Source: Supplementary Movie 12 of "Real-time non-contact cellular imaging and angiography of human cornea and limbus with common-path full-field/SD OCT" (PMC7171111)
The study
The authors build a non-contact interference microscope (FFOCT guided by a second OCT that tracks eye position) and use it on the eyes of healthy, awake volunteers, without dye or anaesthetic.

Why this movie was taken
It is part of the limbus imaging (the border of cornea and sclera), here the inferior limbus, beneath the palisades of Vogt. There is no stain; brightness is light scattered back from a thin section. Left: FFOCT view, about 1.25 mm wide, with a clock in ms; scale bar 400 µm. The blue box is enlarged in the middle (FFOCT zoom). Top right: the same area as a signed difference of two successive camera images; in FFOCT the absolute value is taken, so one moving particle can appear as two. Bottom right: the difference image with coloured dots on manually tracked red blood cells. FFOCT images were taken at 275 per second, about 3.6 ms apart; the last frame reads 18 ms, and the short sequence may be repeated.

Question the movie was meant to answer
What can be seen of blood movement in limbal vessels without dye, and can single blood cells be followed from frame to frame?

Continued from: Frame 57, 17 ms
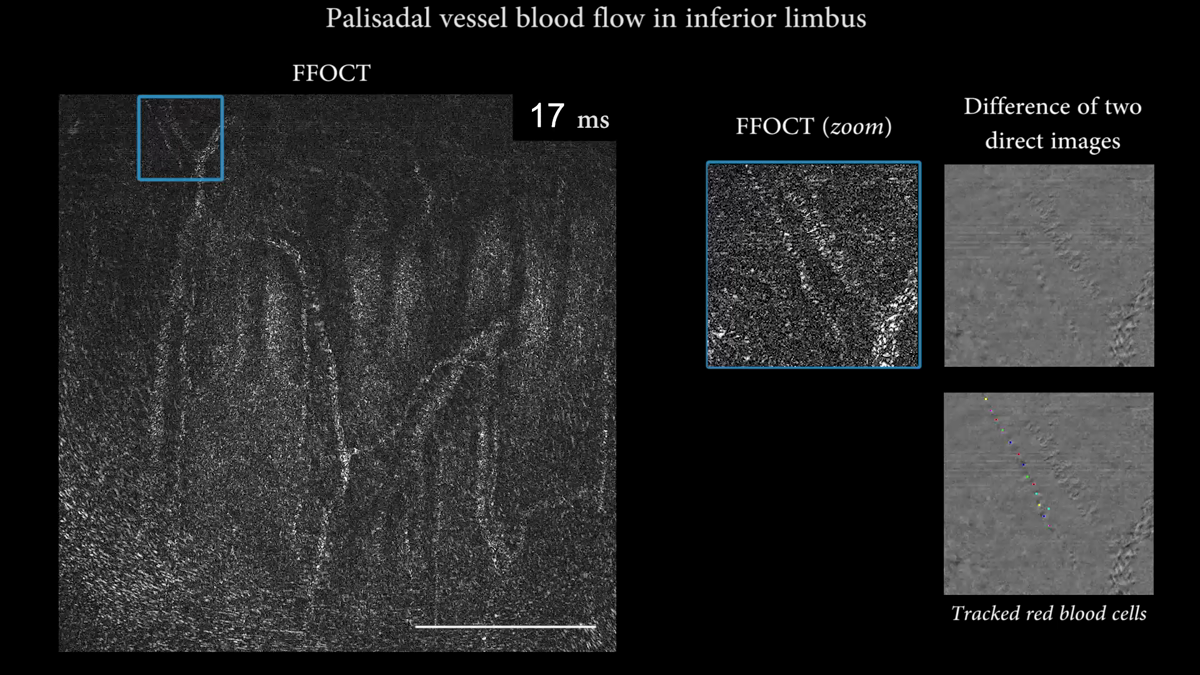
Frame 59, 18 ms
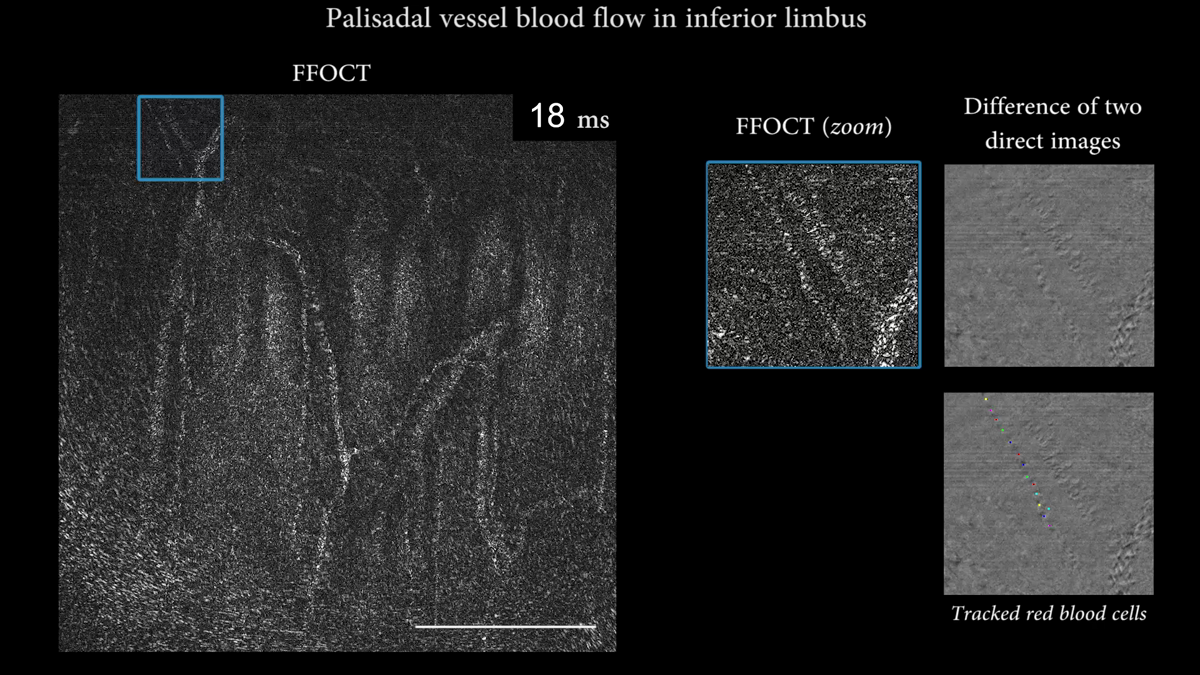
The blood almost certainly keeps flowing, but this last millisecond holds no new step. The same marked cells stay where they were in the capillary, and the limbal vessels, terminal loop and stromal patches are unchanged. Because every part of the tissue holds together, this is a repeated measurement rather than stalled flow. No cell has joined or left the file. Near its upstream end one cell rides slightly to the side of its neighbours, so the file is not perfectly single there.

Over 18 ms, then, single red cells could be followed without dye in the narrow capillary, moving one way at about 2 mm/s and without measurable slowing. In the wider vessels the cells were too crowded to follow singly, but their shared scatter pattern still showed which way blood ran: opposite ways in the broad vessel and its thin companion, and toward the Y-junction along the curved branch. Less than one heartbeat says nothing about pulsation.

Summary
The limbal vessels supply the edge of the avascular cornea. Here, stationary branching vessels carry blood beneath the palisades, and moving red cells make the lumens visible. From 0 ms, a capillary about one red cell wide carries a broken file of cells, probably separated by plasma. To 17 ms the cells advance one way, about 3.4 µm per image or close to 2 mm/s, with no acceleration, pause or pulse. Two tracked cells drift aside along one path, probably a tiny branch. In wider vessels the scatter pattern slides with the blood. The broad vessel (about 1.3 mm/s) and its thin companion (probably over 4 mm/s) run in opposite directions, as a venule and arteriole would. A long curved vessel brings blood at about 4 mm/s to a Y-junction, where it probably divides between stem and thin link. Stromal patches brighten at 7–9 and 13–18 ms while junctions stay nearly fixed, so eye movement and depth shifts probably changed visibility, with the vessels perfused throughout.

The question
Answered for most vessels. Without dye, the movie shows the limbal network, and in one narrow capillary individual cells can be followed between images; the unmarked scatter confirms the direction and speed of the manual marks. Speed assumes about 1.8 ms between images, which the clock supports; at 3.6 ms it would halve. In wider vessels crowding prevents following single cells, but pattern motion gives direction and approximate speed; the thin link at the junction is the least certain. One cell can leave two spots, so cell counts are uncertain. Less than one heartbeat cannot reveal pulsation.

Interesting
First, cells move unevenly along the capillary: about 2.6 µm per image in its middle stretch but 4.4 µm toward its far end, where they are also more widely spaced. I am confident of the difference, but not the cause: the capillary may narrow there, or its middle may slope through the section and look foreshortened. A depth stack would separate these.

Second, the capillary and its wider neighbour run side by side in opposite directions, the neighbour creeping at about 0.6 mm/s toward the fork of the Y-shaped vessel, whose other arm drains the same way. They could be the two limbs of a capillary loop, one bringing blood and one draining it. Confidence is moderate for the opposite flow and low for a loop, since no turn is seen. A depth stack should find the turn.

Third, stromal scatter forms elongated patches between and around vessels at 9, 15 and 18 ms, with darker spaces between them. They may be palisade ridges separated by epithelium, with vessels following that architecture; other OCT work describes capillaries running radially under the palisade folds [PMC11654768]. Confidence is moderate; a registered depth stack, ideally compared with histology of donor tissue, could test it.

